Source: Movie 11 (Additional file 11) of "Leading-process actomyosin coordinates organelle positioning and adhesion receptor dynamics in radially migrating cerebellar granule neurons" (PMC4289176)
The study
The authors isolate cerebellar granule neurons from postnatal day 7 C57BL6 mice, introduce plasmids for fluorescent proteins by nucleofection, and film the neurons in culture, where they can migrate along glial fibres. They follow organelles, the cytoskeleton and adhesion receptors, and in other movies add drugs that act on actin or myosin II.

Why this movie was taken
It is part of the basic description of the primary cilium in migrating neurons; no drug treatment is mentioned. Arl13b-Venus (green) labels the primary cilium and H2B-mCherry (red) labels nuclei. It is a single panel from a spinning disk confocal microscope, with several red nuclei in view; the caption does not say which cell to follow. One frame every 2.5 min, 24 frames, about 57 min; the printed clock (hours:minutes:seconds) runs from 00:02:01 to 00:59:34. Scale bar 10 µm.

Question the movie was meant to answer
Where is the primary cilium relative to the nucleus and the cell's processes, and how do their positions change over time?

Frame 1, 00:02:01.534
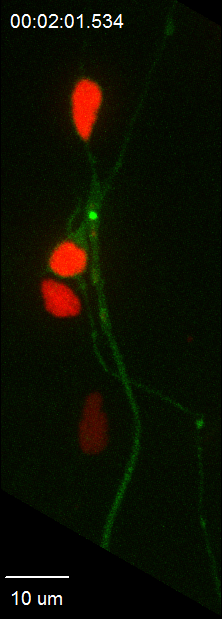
Cerebellar granule neurons migrate by extending a leading process, often along a glial fibre, and then hauling the nucleus into it. In other studies of these cells, the centrosome advances into a swelling of the leading process before actomyosin and microtubule forces bring the nucleus forward. The primary cilium grows from the mother centriole, so Arl13b, a small GTPase of the ciliary membrane, should also roughly report where the centrosome sits. H2B-mCherry marks chromatin, and together the two labels test whether the cilium leads, trails or moves with the nucleus.

At the start, one compact, intense Arl13b-Venus spot marks a cilium in the dilated beginning of a thick process. It most likely belongs to the uppermost neuron: that nucleus tapers toward a thin strand, filled with fainter Venus that is probably reporter outside the cilium, and the strand widens straight into this dilation. The cilium would then already sit about 12 µm ahead of its nucleus, on the leading-process side. The rounded nucleus of the central pair lies only about 5 µm from the cilium and its cytoplasm touches the same crossing, so that neuron remains a candidate, but the thick process runs on past it as a separate structure. The other nuclei show no clear cilium, perhaps because those cells carry little Arl13b-Venus or their cilia lie out of focus. One frame cannot show which cells are migrating, or in which direction.

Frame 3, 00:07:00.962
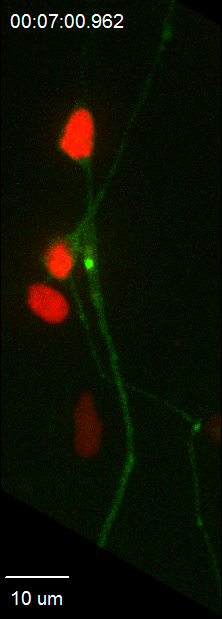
The uppermost neuron looks like the migrating cell, with its centrosome running ahead of its nucleus. The cilium travels about 7.5 µm along the thick process, slowly at first and then roughly 6 µm in the second 2.5 min. The uppermost nucleus follows in the same direction more steadily, by about 4 µm, so its gap to the cilium widens from about 12 to 16 µm. The rounded central nucleus stays in place while the cilium passes alongside it, within the process that continues toward the uppermost cell, which argues against the central neuron as owner.

The spurt probably reflects the centrosome being drawn forward by actomyosin flow or by dynein pulling on microtubules in the leading process; these labels cannot separate them. The nucleus shortens and loses its tapered tip as its rear advances more than its front, perhaps because the rear recoils after a stretch or the front meets resistance. Overlapping processes still leave ownership unproven.

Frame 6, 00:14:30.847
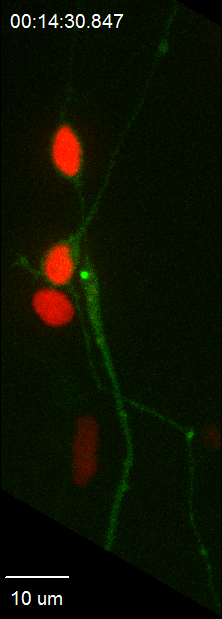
The cilium now shuttles while the uppermost nucleus hardly moves, so the two are not rigidly coupled. The cilium slips back about 1.5 µm, jumps forward about 4 µm, then slips back about 1 µm, for a net gain near 2 µm. The uppermost nucleus shifts about 2.5 µm the same way and narrows into a spindle, consistent with squeezing toward its thin leading process. Neighbouring neurites and the central nucleus drift about 1 µm in that direction too, so the true gains are nearer 0.5–1 µm for the cilium and 1–1.5 µm for the nucleus. The back-and-forth steps are larger than this drift and probably reflect opposing pulls on the centrosome from microtubule motors and actomyosin.

The cilium sits beside the rear of a swelling in the thick process, and that rear now tapers off near the central nucleus. Only a faint thread still joins it to the crossing, so the uppermost neuron remains the best candidate owner without proof. Its gap to the cilium moves between about 14 and 17 µm.

Beside the central pair, a short fork-tipped protrusion has emerged, probably exploratory. The faint lowest nucleus also advances, by about 4 µm including the drift, but without a visible cilium.

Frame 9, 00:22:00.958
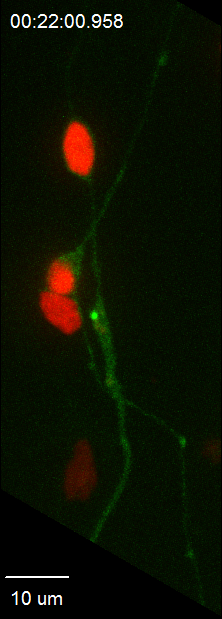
The cilium and the swelling beside it advance together while the uppermost nucleus stalls, so they behave as one unit largely uncoupled from that nucleus. The cilium moves about 6.5 µm, roughly 4 µm in the first 2.5 min, then more slowly without reversing. Neurite landmarks shift about 1 µm the same way, so most of this is real advance. The uppermost nucleus backs up about 2 µm, or about 3 µm against those landmarks, and then partly recovers; its gap to the cilium widens from about 15 to 22 µm. It briefly broadens, then becomes a smooth oval again, probably as forces around it shift.

As the swelling's rear moves forward, it leaves a thin strand that lines up with the uppermost cell's process through the crossing. This strengthens the case for that neuron as owner, although a neuron with an unlabelled nucleus remains possible. Cytoplasm and centrosome are probably being drawn forward together by actomyosin or dynein. Dim puncta in the mCherry channel, which at 00:02 were strung out along this process up to about 17 µm ahead of the cilium, are now mostly clustered within about 4 µm of it, with one left about 12 µm ahead. The cilium has partly caught up with them, so organelles are probably gathering around the centrosome.

The fork-tipped protrusion retracts within 5–7.5 min, as expected of a failed exploratory branch. The central nuclei press together and deform. Part of the lowest nucleus's 3 µm movement may be drift.

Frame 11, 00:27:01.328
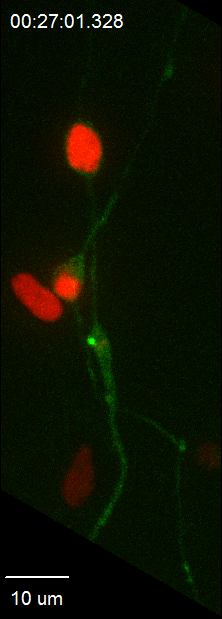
The cilium and its swelling keep advancing while the uppermost nucleus waits. The cilium moves about 2 µm in each 2.5 min step, steadier than its earlier spurts, and the gap to that nucleus reaches about 26 µm. The nucleus makes no clear advance and becomes shorter and broader, consistent with relaxed squeezing or less pull along its axis. Some neurites shift 1–2 µm, so part of the cilium's 4 µm may be drift.

The swelling's rear moves about 5 µm but its front beads only about 2.5 µm, so the cytoplasm compacts around the cilium, perhaps through contraction at its rear. Dim puncta in the mCherry channel stay beside the cilium, probably lysosomes that cluster near the centrosome. If they hold degraded H2B-mCherry rather than autofluorescent material, the owner's nucleus should be labelled, modestly favouring the uppermost neuron.

The lower central nucleus swings outward about 4 µm, first growing a pointed tip, then becoming rod-shaped as it slides along its rounder neighbour. It moves independently of this cilium and shows no clear one of its own.

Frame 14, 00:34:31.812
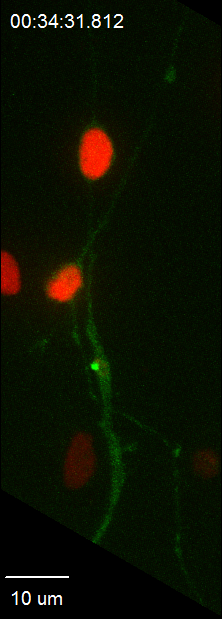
The cilium keeps advancing ahead of the stationary uppermost nucleus, but the cytoplasm around it now redistributes rather than compacting. The cilium moves about 4 µm at a fairly even pace, while that nucleus mostly shifts sideways, and their gap reaches about 29 µm. The swelling draws out into a broader tail behind the cilium, while the process ahead thickens and sprouts a short side protrusion. Contraction around the cilium has probably eased, letting cytoplasm spread both ways; the thickening ahead could also be an overlapping neurite. The dim mCherry puncta still travel with the cilium.

The rod-shaped nucleus separates from its rounder neighbour and travels partly out of view, so whatever held the pair together was not lasting. The rounder nucleus first gains a dim lobe in the adjoining cytoplasm, then fills out as an oval, suggesting that it tips into the focal plane or squeezes into that space. The lowest nucleus reverses by about 3 µm, mostly in the first step, against the cilium's direction.

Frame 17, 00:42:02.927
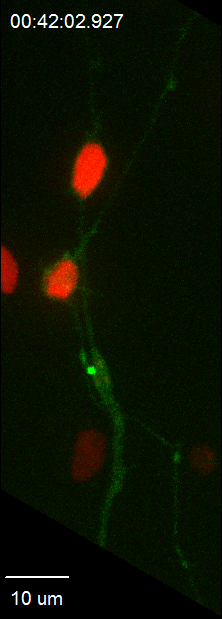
The uppermost nucleus begins to advance again while the cilium pauses, as expected if centrosome and nucleus move in alternate phases. The nucleus gains about 2.5–3 µm, half of it in the last 2.5 min, as it tilts and draws its front into a point facing the thin process. That shape suggests renewed pulling from ahead. In other work on granule neurons, actomyosin gathers in front of the nucleus rather than behind it (PMC7490296), so squeezing from the rear is less likely here. The cilium steps forward about 1 µm, slips back, and ends almost where it began, so the gap, after its long widening, shrinks from about 29 to 27 µm. Neurite landmarks shift up to about 1 µm the same way, so some of the nuclear gain may be drift. The timing favours this neuron as owner without proving it.

Around the cilium, the swelling's broad tail is drawn back in during the first 2.5 min, so its earlier spread was brief. The side protrusion ahead is gone in the same step, but another one appears about 4 µm farther along, forks by 00:39, and then thins, so the leading process keeps probing. Dim mCherry puncta stay beside the cilium. A varicosity on the adjacent thin neurite moves about 4 µm to lie against the swelling.

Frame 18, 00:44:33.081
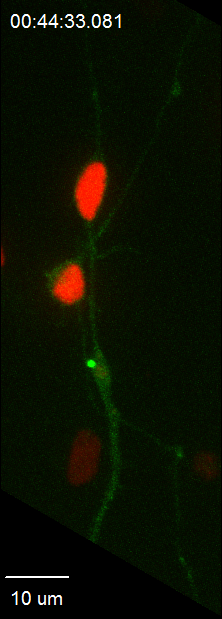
The uppermost neuron's nucleus now makes its fastest steady advance so far, about 3–3.5 µm in 2.5 min, while the cilium slips back about 1 µm. Their gap closes from about 27 to 22 µm, which strengthens the two-stroke picture: the centrosome runs ahead first and the nucleus catches up later. Nearby landmarks shift by 1 µm or less in mixed directions, so drift cannot account for the nuclear jump. The nucleus lengthens and narrows as it goes, with its front slightly outpacing its rear, as expected of a pull from ahead or a squeeze into a narrow process. Dynein and actomyosin could each do this.

The thin strand from this nucleus now runs nearly straight past the central cell to the swelling by the cilium, perhaps under tension. That makes the uppermost neuron the more likely owner. A bead on the process behind the nucleus also seems to move forward by about 4 µm, probably as the trailing process is towed. A fine side protrusion appears near the crossing; its owner is unclear.

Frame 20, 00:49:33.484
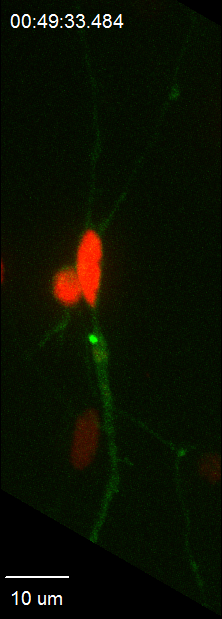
The uppermost neuron makes its main nuclear jump, and the cilium's ownership is now close to settled. Its nucleus advances about 12 µm in 5 min, faster in the second half, along the very strand that leads to the cilium, while the cilium slips back about 4 µm. Their gap collapses from about 22 to 5 µm, with the cilium still ahead. Fixed neurite landmarks barely shift.

The nucleus stretches from about 9 to 12 µm, its pointed front outrunning its rear, which favours pulling from ahead. Dynein on the nuclear envelope, walking toward the centrosome, could draw the two together. Actomyosin ahead of the nucleus could do so too: in granule neurons it gathers in front of the nucleus, and no pushing force was detected behind (PMC7490296).

The mCherry puncta retreat with the cilium, and the swelling narrows into a more evenly thick leading process. The migrating nucleus passes closely against the central one, which stays in place. A protrusion emerges below that cell, perhaps its own. The lowest nucleus moves about 4–5 µm the opposite way, then partly returns, independently of this cilium.

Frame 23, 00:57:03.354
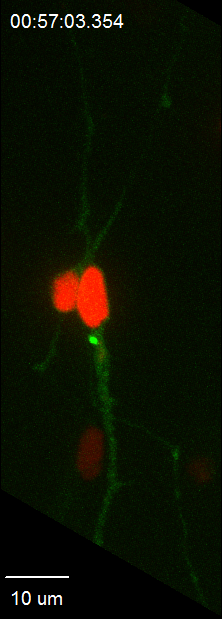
The migrating neuron is finishing its nuclear stroke. The nucleus catches up with a nearly stationary cilium, which shifts by less than 1 µm per step. The gap falls from about 5 to 2 µm with the cilium still ahead, so the centrosome is probably being held in place as the nucleus is drawn toward it.

The nucleus does not glide: its rear first advances about 3 µm while its front barely moves, making it shorter and broader. It then lengthens again with a pointed front, before its whole body moves forward about 3 µm and its tip blunts. The first rear-led step fits elastic recoil after the stretch, once the front is held up. Squeezing from behind by actomyosin would give the same shape change, but in other work granule neurons lack the rear F-actin build-up seen in interneurons (PMC7490296). These labels cannot rule it out.

The dim mCherry puncta stay just ahead of the cilium. The central nucleus holds its place as the other slides past, while the protrusion below it briefly broadens and branches, then thins to a small terminal swelling, as an exploring growth cone might.

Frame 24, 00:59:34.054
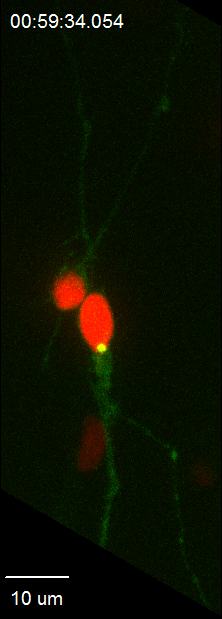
The migrating neuron completes its nuclear stroke. The nucleus advances about 4 µm in 2.5 min and closes the last 2 µm to the cilium, which now overlaps its leading tip. The cilium may lie just above or below the nucleus, or in a shallow dent, but the nucleus has not overtaken it.

The cilium also moves 1–2 µm, mostly forward, so the centrosome is not rigidly anchored; the arriving nucleus may push it, or a new advance may be starting. The nucleus becomes a smooth, slightly shorter oval, its front and rear advancing almost equally, while the dim mCherry puncta remain ahead.

Across the movie, the cilium leads by a gap that grows from about 12 to 29 µm, then collapses to zero, supporting two-stroke migration with loose coupling.

The central nucleus stays in place but rounds up as its neighbour slides past, probably relieved of compression. The protrusion below it thins and loses its terminal swelling.

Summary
The granule neuron moves in two loosely coupled strokes: its cilium, and probably the centrosome beneath it, advances along the leading process before the nucleus follows. From 00:02 to 00:34, the cilium moves about 24 µm, of which 4–5 µm is drift shared with neighbouring neurites, so its own advance is about 19 µm. It goes in spurts with brief reversals and then more evenly from about 00:19, together with a cytoplasmic swelling. The uppermost nucleus creeps forward about 4–5 µm by 00:14, then stalls and slips back by 2–3 µm relative to the landmarks, so the gap widens from about 12 to 29 µm. By 00:42 the cilium has paused and the nucleus tapers and restarts. Between 00:44 and 00:49, the nucleus jumps about 12 µm past a stationary neighbour while the cilium slips back about 4 µm, leaving a gap of 5 µm. By 00:59 they overlap at the nucleus's leading tip. The nucleus stretches, shortens and rounds on the way, consistent with pulling from ahead followed by elastic recoil. Dynein and actomyosin in front of the nucleus are probable sources of force, and granule neurons show no rear actin build-up or pushing force in other work (PMC7490296), but no force was visualised or tested here.

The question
The primary cilium stays ahead of the nucleus, on the leading-process side, usually beside the rear of the swelling. Their spacing opens and closes: about 12 µm at 00:02, 22 at 00:22, 29 at 00:34, 5 at 00:49, and overlap at 00:59. The cilium therefore leads without keeping a fixed distance, and the nucleus catches up without overtaking it. The movie answers the question clearly for this one neuron, but only partly in general, because it shows a single cycle in one cell with a cilium in view. Ownership was inferred from the strand that joins this nucleus to the swelling and from the nuclear jump along it; crossing neurites made it less certain early on.

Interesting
1. The cilium slips back as the nucleus jumps, suggesting that the two are pulled toward each other. I am fairly confident of the movement, since landmarks barely shift then, but not of the force. Severing microtubules between them with a laser, or disrupting nuclear-envelope dynein, should reduce the backslip if they are mechanically linked.

2. Dim mCherry puncta begin strung out along the process up to about 17 µm ahead of the cilium, mostly cluster near it by 00:22, and then travel with it both forward and back. They may be lysosomes gathering near the centrosome, which would then move as one organelle group. I am confident of the association but unsure of their identity. A lysosomal marker such as LAMP1, with a centriole marker and an H2B-free control, would test this.

3. The nucleus first stretches with its front leading, then shortens as its rear catches up. This could mean pulling followed by elastic recoil, or a squeeze from behind that is not expected in granule neurons. My confidence is moderate, because tilt out of focus also changes shape. Fast three-dimensional imaging of the nucleus with myosin II, followed by acute local myosin inhibition ahead of or behind it, would help separate these.

